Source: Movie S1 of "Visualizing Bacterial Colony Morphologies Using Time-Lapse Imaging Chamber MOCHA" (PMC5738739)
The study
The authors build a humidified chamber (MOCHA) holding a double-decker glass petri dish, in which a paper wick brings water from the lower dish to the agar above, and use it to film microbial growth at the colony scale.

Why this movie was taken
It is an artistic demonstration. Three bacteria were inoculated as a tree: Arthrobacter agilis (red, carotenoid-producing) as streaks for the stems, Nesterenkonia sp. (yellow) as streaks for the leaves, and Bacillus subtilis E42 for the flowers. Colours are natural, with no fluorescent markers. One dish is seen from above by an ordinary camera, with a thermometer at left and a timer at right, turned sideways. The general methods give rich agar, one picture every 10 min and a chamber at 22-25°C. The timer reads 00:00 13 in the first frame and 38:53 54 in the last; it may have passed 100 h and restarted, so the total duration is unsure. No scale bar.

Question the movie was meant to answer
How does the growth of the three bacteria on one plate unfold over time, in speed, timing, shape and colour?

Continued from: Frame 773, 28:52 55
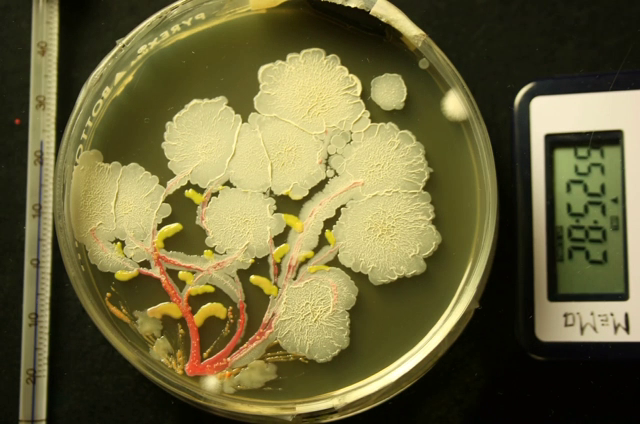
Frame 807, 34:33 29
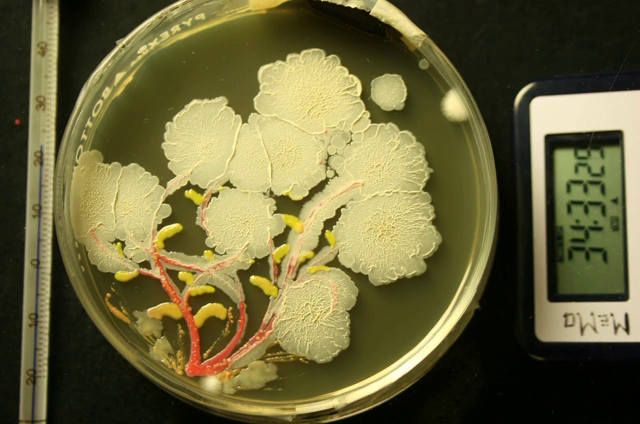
None of the populations spreads measurably over these nearly six hours, so the flowers' standstill now spans about 29 hours. The *B. subtilis* flowers facing open agar on the right keep every lobe and fold in place, and the probable mould holds its outline.

The small satellites crowded between the upper and right-hand flowers also remain distinct, neither enlarging nor being absorbed by their large neighbours. Cells there probably share agar drained from all sides, and matrix-bound films with little growth pressure have no means of merging. The isolated satellite, with far more open agar around it, is equally still. Crowding alone therefore cannot explain the present arrest, although it probably stopped the clustered colonies sooner.

*Nesterenkonia* leaves no longer widen, and exposed *A. agilis* keeps its red. The pale bumps along the *A. agilis* trunk and right-hand stem remain, some a little larger, so a few sites may still be growing there. Dormancy, very slow growth or balanced turnover all remain possible elsewhere.

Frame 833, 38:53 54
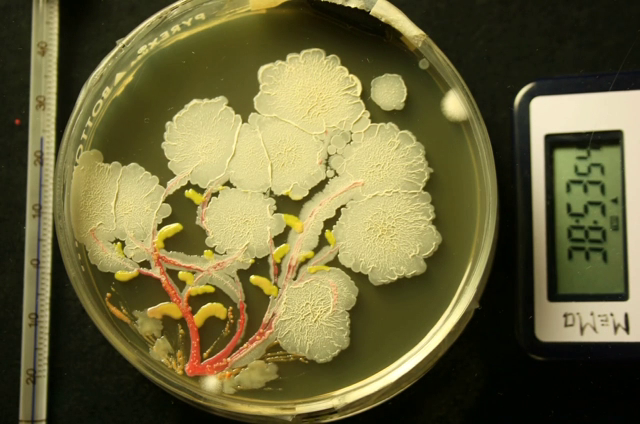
*B. subtilis* ends as it has stood for about 33 hours, with every free lobe, fold and seam in place over these last four, including where the right-hand pair faces bare agar. The probable mould and isolated satellite also hold their outlines. The thermometer reads about 1.5°C higher, with no visible response, so the slight earlier dip was probably not what held growth back. The pale bumps on the *A. agilis* trunk and right-hand stem are at their clearest, the only hint of continuing growth.

The timer restarted once: pictures ten minutes apart add up to about 139 hours. *B. subtilis* set most of its outline in the first two days, spreading quickly, then wrinkling as it slowed. *A. agilis* built up pigmented biomass in place and lost exposed red on its upper branches to a pale film. *Nesterenkonia* leaves stayed compact but kept broadening for days after the flowers slowed. Local food depletion and a stiff matrix probably fixed the flowers' borders, but the movie tests neither directly, nor whether the cells are now dormant, dead or slowly turning over.

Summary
Three bacterial populations grow from living ink, feeding on the same agar. *Bacillus subtilis* flowers surface between about 5:40 and 7:20, thicken mainly in place to about 13 h, then spread, fastest at about 22-27 h. Their rims become scalloped, and touching flowers keep raised seams (29:43). Expansion then slows steadily while folds spread from about 32-35 h, probably because growth within a stiff matrix buckles the film; by about 105 h the flowers stand still. *Arthrobacter agilis* fills its streaks from about 4 h and reddens as carotenoid-bearing biomass accumulates, until pale film veils its upper branches. *Nesterenkonia* leaves are faintly traceable by 19 h, thick and yellow by 46 h, and keep broadening to about 130 h. A probable mould appears at about 46-48 h near the right-hand rim, spreads most before 86 h and stops near 105 h; a second grows at the tree base. The timer restarted once, so the film lasts about 139 h. Local food depletion, waste or matrix stiffness may fix the borders; dormancy and death cannot be distinguished.

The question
The movie answers it clearly for order and shape, partly for speed and colour. *B. subtilis* spreads first and farthest, making lobed, then wrinkled, films; *A. agilis* and *Nesterenkonia* stay close to their streaks. The empty tree at 00:00 13, broad lobed flowers with faint leaves at 29:43, and folded flowers with yellow leaves at 63:06 show this sequence. The matching flower outlines at 13:51 and 38:53 after the restart show their plateau. The plateau is not shared: leaves broaden and stems are overgrown long after the flowers slow. Growth rates cannot be compared strictly, because seeding was uneven, there is no scale bar, thickness is unmeasured, neighbours interact and temperature drifts between about 22 and 25°C. Colour mixes biomass, pigment per cell and lighting.

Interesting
1. Pale, lobed film lines the thick *A. agilis* stem by about 25 h, ahead of the flower front, and later veils the upper branches, cutting their exposed red by about two fifths between 55 h and the end. It is probably *B. subtilis*, using the streaks as wet tracks or food, or smeared there at inoculation; in other work its surfactin drives flow along corners [PMC9603562]. I am fairly confident of the overgrowth, not the cause. Labelled *B. subtilis* meeting live, killed or inert streaks would test this.

2. *B. subtilis* slows beside bare agar where the probable mould still grows, and does not resume when the plate warms by about 2°C near 114-119 h. This argues against plate-wide exhaustion or cooling, though moulds may have different needs. I am confident of the arrest, unsure why. Reinoculating that agar, adding nutrients or water at the rim, and testing matrix mutants would separate the causes.

3. From about 70 h, *Nesterenkonia* leaves near the tree base turn tan, most where one touches a greyish base colony, while upper leaves stay more nearly lemon yellow. Because it is local, lighting alone is unlikely. From about 90-105 h, small pale bumps also dot the *A. agilis* trunk; they may be papillae, other cells or crystals. I am moderately sure of both changes, not their causes. Pigment extraction from leaves grown alone and with each neighbour, and restreaking the bumps, would test them.

